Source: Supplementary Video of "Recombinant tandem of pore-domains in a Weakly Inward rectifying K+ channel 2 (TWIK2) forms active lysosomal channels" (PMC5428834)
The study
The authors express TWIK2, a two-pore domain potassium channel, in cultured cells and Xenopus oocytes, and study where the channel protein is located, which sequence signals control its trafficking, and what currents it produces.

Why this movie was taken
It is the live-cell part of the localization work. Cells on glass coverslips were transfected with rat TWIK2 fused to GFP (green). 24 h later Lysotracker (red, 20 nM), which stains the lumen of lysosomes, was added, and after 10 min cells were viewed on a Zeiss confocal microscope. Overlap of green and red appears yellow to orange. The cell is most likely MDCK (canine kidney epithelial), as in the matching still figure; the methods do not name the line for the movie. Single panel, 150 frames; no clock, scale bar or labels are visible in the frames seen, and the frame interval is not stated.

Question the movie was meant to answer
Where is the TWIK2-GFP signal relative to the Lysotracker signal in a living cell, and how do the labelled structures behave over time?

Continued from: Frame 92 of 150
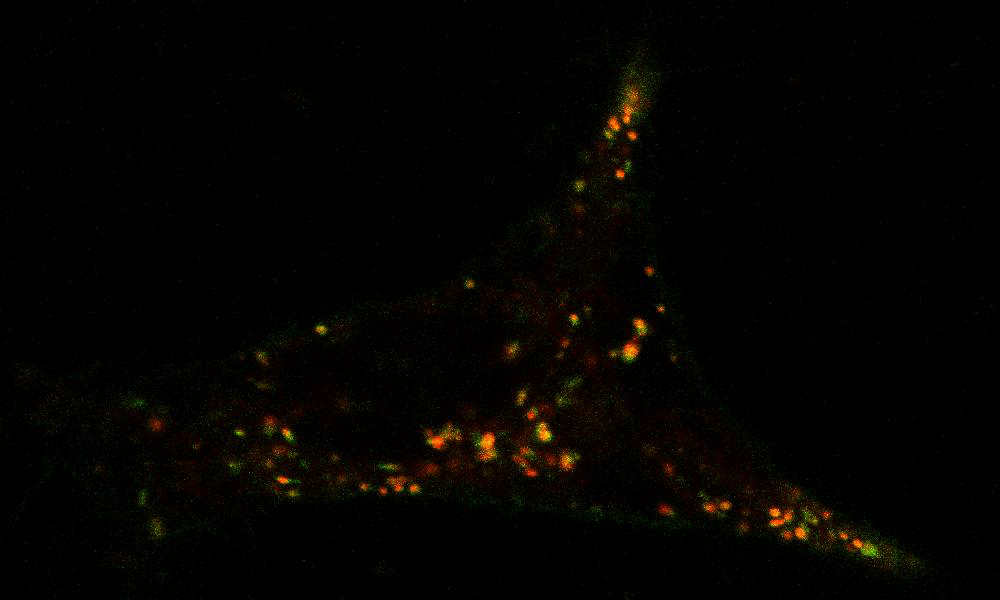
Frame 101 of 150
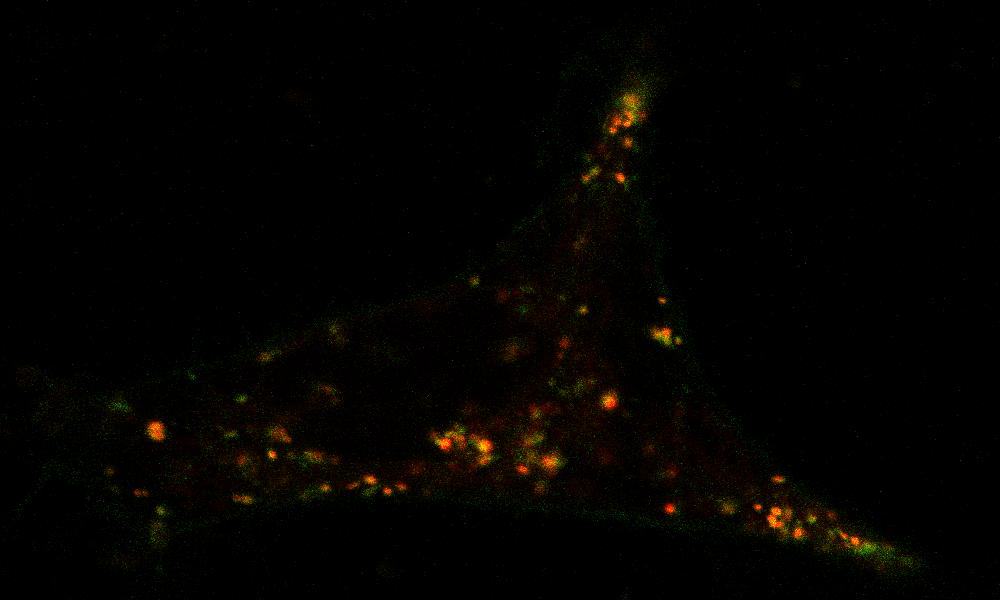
The cell sends the two bodies that had just separated toward the upper process to different destinations, so independent motors probably act on each. The lower one runs toward the juxtanuclear cluster, briefly trailing small bodies that may be tubule fragments or neighbours on the same track. It then nearly stops before reaching the cluster, keeping TWIK2 and Lysotracker together. Dynein probably drove this run, and a tether or balanced motors may have halted it. The other body lengthens and moves outward to the cell edge, where it gathers beside small TWIK2-bearing vesicles. Their outlines still differ, so fusion is not shown.

In the left process, a compact double-labelled body draws out over three frames into a long strand reaching beneath the nucleus, then gives way in one frame to a separate body near each end, both carrying both labels. That sequence fits tubulation followed by fission, though two vesicles pulled apart along one track could look the same. Nearby, a Lysotracker-rich vesicle brightens in both labels almost in place, probably by rising into focus.

The TWIK2-rich body above the cluster spreads into faint, patchy material with little acidic label. That fits a tubulovesicular endosome better than the single vesicle I suggested, though defocus could contribute.

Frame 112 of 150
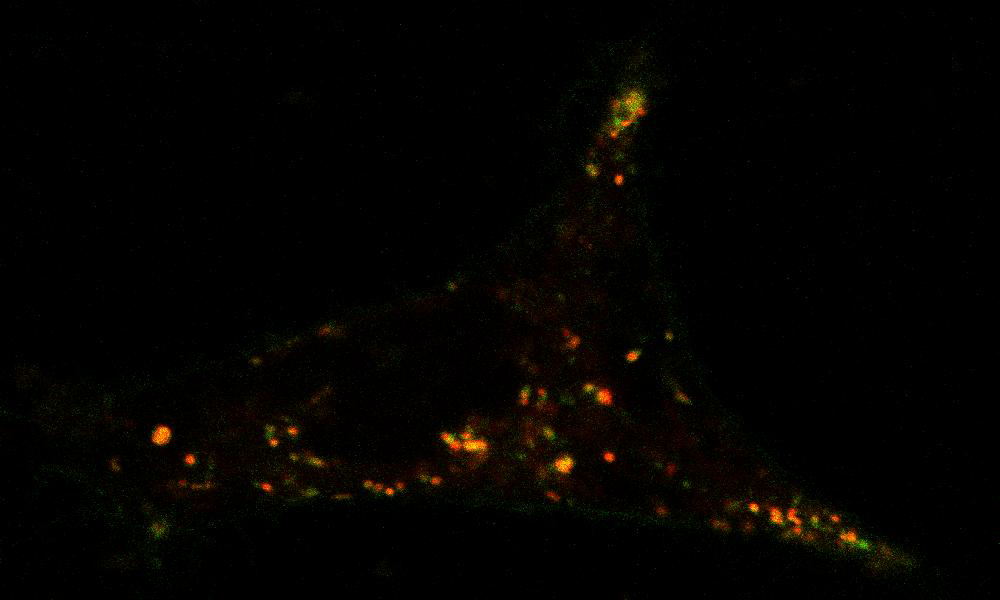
The cell takes apart the group that had gathered at its right-hand edge, so that association ends in dispersal, not lasting fusion. From partway through the interval, small TWIK2-rich bodies appear along the edge toward the right process. The group itself holds, then lengthens and, within about two frames, gives way to a compact double-labelled vesicle lying further inside the cell and an elongated TWIK2-rich body farther along the edge. Motors pulling docked vesicles onto different tracks would explain this, as would fission, but the jump is too quick to follow each member.

The vesicle that halted short of the cluster stays put while a small TWIK2-rich neighbour settles against it, consistent with a tether. Beside the cluster, a Lysotracker-rich body brightens almost in place, either coming into focus or becoming more acidic. Another starts at the base of the right process, creeps outward and dims, so transport there is slow as well as fast. TWIK2 still sits mainly on acidic organelles.

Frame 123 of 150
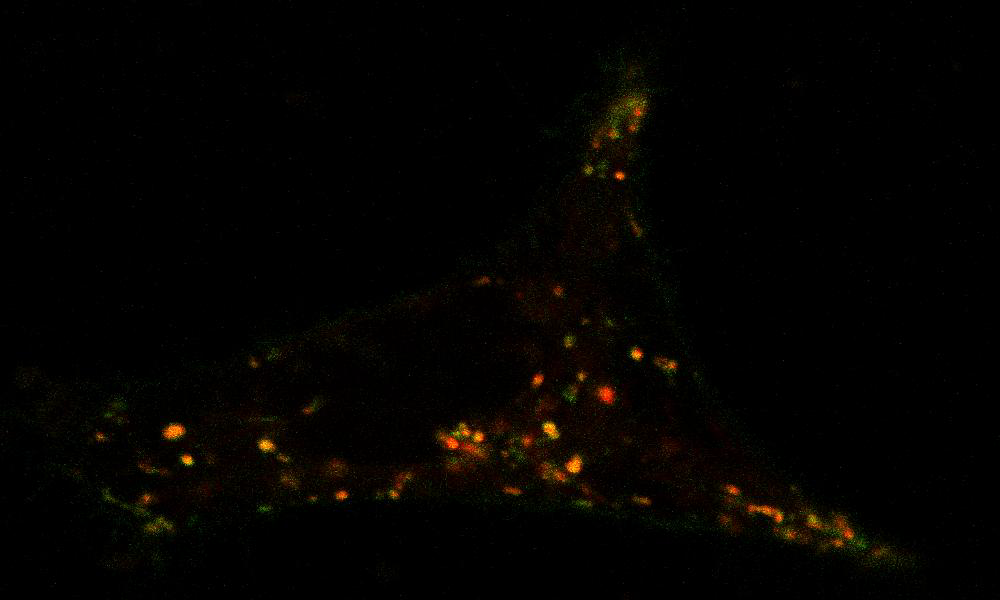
The cell keeps remodelling its acidic organelles, and motion and anchoring differ from one vesicle to the next. The vesicle that halted short of the cluster stays put while its TWIK2-rich neighbour separates and fades, so that neighbour was probably not what anchored it. Between them and the nucleus, small bodies line up and become slanted streaks pointing toward the upper process; one appears to move outward, then back, and ends compact. Lasting several frames, this fits a stretched or tubular endolysosome better than scan smear, perhaps pulled by opposing motors. At the margin of the left process, a double-labelled strand rich in TWIK2 lengthens over about three frames and then shortens back into its body, which looks like a tubule extending and retracting, although a fold of the cell margin could contribute.

At the right-hand edge, a Lysotracker-rich signal abruptly joins the elongated TWIK2-rich body, forming a forked shape that becomes a compact double-labelled one: docking, or possibly fusion. The Lysotracker-rich body beside the cluster gains a small partner, dims and disappears, by losing acidity or leaving focus. In the right process, separate vesicles give way to a continuous acidic strand containing TWIK2, either a tubule or closely packed neighbours.

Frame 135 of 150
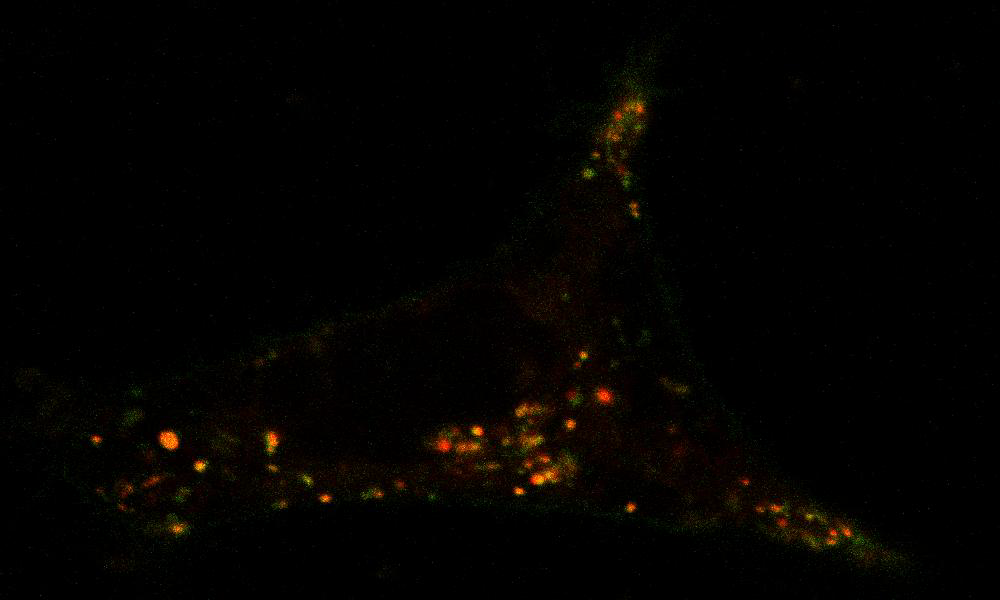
The cell delivers a TWIK2-containing carrier toward the juxtanuclear cluster. Beside the nucleus, a TWIK2-rich body meets a small double-labelled one. A thin streak then lies alongside and advances inward, while the small body stays nearly in place. A Lysotracker-rich vesicle also creeps toward the cluster, and elongated double-labelled bodies replace both where their paths meet. The streak's progress suggests a tubular endosome pulled by dynein; whether it docked or fused is unresolved.

Within the cluster, one TWIK2-rich vesicle lengthens and spreads into patches, while another loosens around an acidic partner that stays compact. Fission, tubulation or tilt out of focus could explain this.

At the right-hand edge, a vesicle stretches outward to meet the compact body I described, then the pair dims in both labels, so leaving focus is likelier than losing acidity. The right-process strand resolves into separate vesicles, favouring packed neighbours, although a tubule could have divided.

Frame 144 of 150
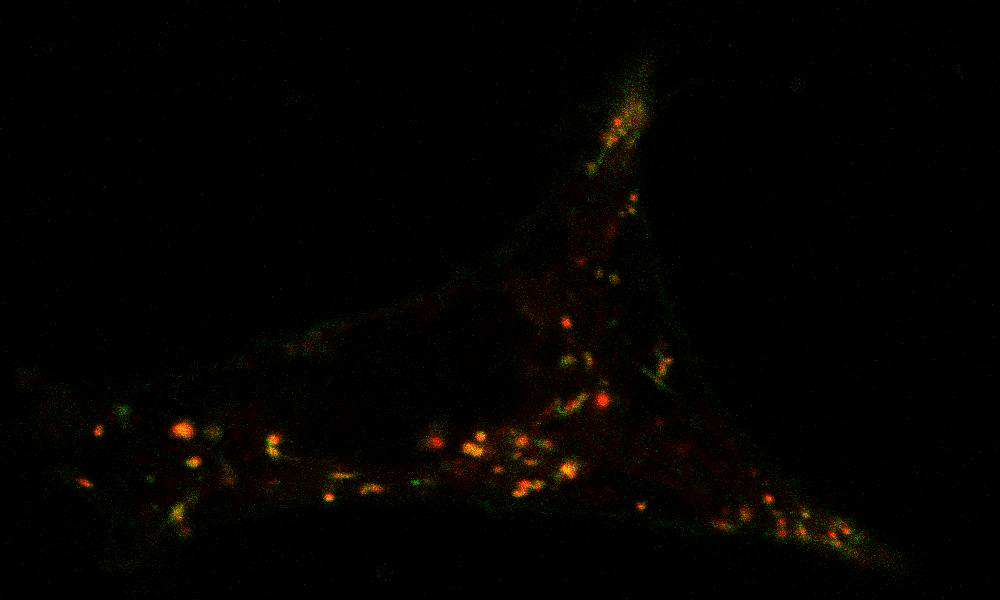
The cell now sends acidic organelles out of the juxtanuclear region toward the upper process, the reverse of the delivery I described last. An elongated double-labelled body beside the nucleus resolves into a Lysotracker-rich and a TWIK2-rich part. These advance gradually, then a Lysotracker-rich vesicle appears ahead of the TWIK2-rich body, as if it had overtaken it within about two frames. Kinesin-driven transport is likely, though that rapid step could also be a different vesicle entering focus. The large acidic body beside this route barely moves, while a TWIK2-containing strand extends from it toward the cluster.

At the right-hand edge, double-labelled material brightens again, supporting the focus explanation for its earlier dimming. A straight TWIK2-rich line with little Lysotracker runs up to it from near the base of the right process within about three frames, then slows and shortens beside it. It advances by roughly its own length in one frame, so it is probably a fast carrier drawn out by the scan, or a short mobile tubule, travelling along a track near the cell edge.

In the cluster, the spread TWIK2 signal around the acidic partner gives way to a compact double-labelled body beside a row of small ones, favouring tilt or tubule retraction over lasting dispersal.

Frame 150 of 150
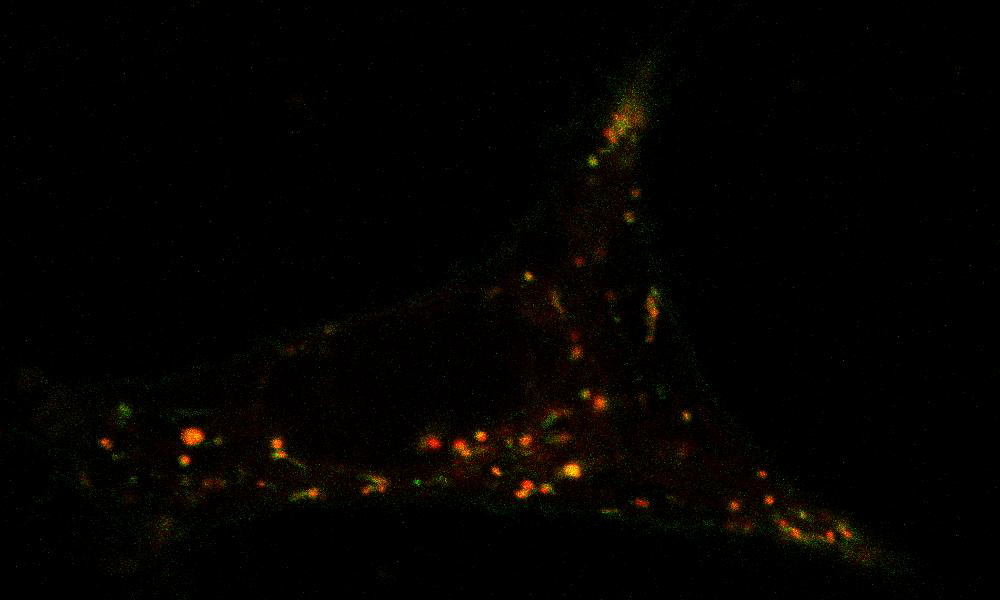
The cell does not sustain the outward transport I described beside the nucleus. The leading Lysotracker-rich vesicle is lost from its advanced position within one frame, and an acidic body then lies next to the TWIK2-rich one. This row next lengthens, and by the end its members have parted in both directions. Opposing kinesin and dynein activity fits this, though vesicles could have exchanged through focus.

At the right-hand edge, double-labelled material runs toward the upper process over about two frames, compacts, then slows and stretches along the edge, perhaps into a tubule. The TWIK2-GFP line there disappears.

The strand on the large acidic body shrinks away, leaving a small TWIK2-rich body touching it for several frames: fission or a docked neighbour.

Throughout the movie TWIK2 stays mainly on mobile acidic organelles, supporting endolysosomal localization. Lysotracker cannot separate lysosomes from late endosomes, and nothing here measures channel activity.

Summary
The cell carries TWIK2 in the membrane of acidic endolysosomes, which it moves, holds and brings into contact throughout the movie; times are frame numbers because the interval is unknown. At frame 1, most TWIK2-GFP lies on Lysotracker-positive vesicles, clustered beside the probable nucleus and spread into three processes. Vesicles pause and run both ways, probably driven by dynein and kinesin on microtubules. Two large left-process vesicles pass each other by frame 53, which argues against bulk flow. The big juxtanuclear vesicle moves much less: it wanders about its own width, touching one neighbour by frame 36, pairing with another by 48 and separating by 62. Groups near the upper process and right-hand edge also form and disperse (frames 81–112). Thin TWIK2-rich threads hold their place for many frames (1–16), and other bodies stretch into strands and break up or retract (frames 70, 94–97, 114–120). Both labels dim together at frames 78–79 and recover by 82 with smaller vesicles in view, most likely a focus shift, so organelle numbers cannot be compared across it. At frame 150 the distribution is still mainly endolysosomal and transport continues.

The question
The movie answers partly. It clearly shows TWIK2-GFP mainly on Lysotracker-positive organelles: at frames 1, 29, 70, 90, 112 and 150, roughly 75–85% of the bright TWIK2-GFP area overlaps Lysotracker, against about 10–20% when one signal is displaced by about one vesicle width. The fraction is alike before and after the focus shift. Joint movement (frames 23, 53 and 101) makes chance overlap unlikely for those vesicles. The overlap is incomplete: some bodies carry mostly one label, and faint GFP marks the cell edge. The labelled structures pause, move both ways, associate and separate, but fusion, fission and docking are not resolved. Lysotracker cannot distinguish lysosomes from late endosomes, one section cannot quantify surface channel, and one overexpressing cell cannot establish where native TWIK2 resides. Cell type may matter: in transfected macrophages, TWIK2 was found mainly in early and recycling endosomes, with much less in lysosomes (PMC10202452).

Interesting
1. Paired organelles keep acidic and TWIK2-rich ends apart over several frames (29–62), and some later separate. This suggests docking or kiss-and-run more than full fusion; confidence is moderate. Fast volumetric, simultaneous two-colour imaging with a loaded fluorescent dextran and a photoactivatable TWIK2 would test lumenal and membrane mixing.

2. Thin TWIK2-rich strands carry little Lysotracker. One thread in the right process (about frames 3–16) and one rod beneath the nucleus (frames 1–6) stay in place too long to be scan smear, so confidence is moderate that they are tubules or tight rows of carriers. Another strand travels about its own length in a frame (141–144) and could be a smeared carrier. Confidence is low that they sort the channel out of lysosomes for recycling, because narrow lumens hold little dye. In macrophages, ATP sends endosomal TWIK2 to the surface through Rab11a (PMC10202452), so faster super-resolution imaging with Rab11a and retromer markers, and depletion of each, would be a good test.

3. The large juxtanuclear vesicle stays confined while nearby vesicles run. Swelling lysosomes slows their diffusion but not their motor-driven runs in other cells (PMC3908945), and similarly large left-process vesicles do move past each other here, so size alone is a poor explanation; tethering or weak motor engagement is likelier. Confidence is moderate for the slow motion but low for its cause, and the vesicle's identity across the focus shift is uncertain. Tracking with labelled microtubules and ER, then disrupting microtubules or contact-site tethers, would help. Comparing untransfected cells would show whether TWIK2 overexpression enlarges such organelles.

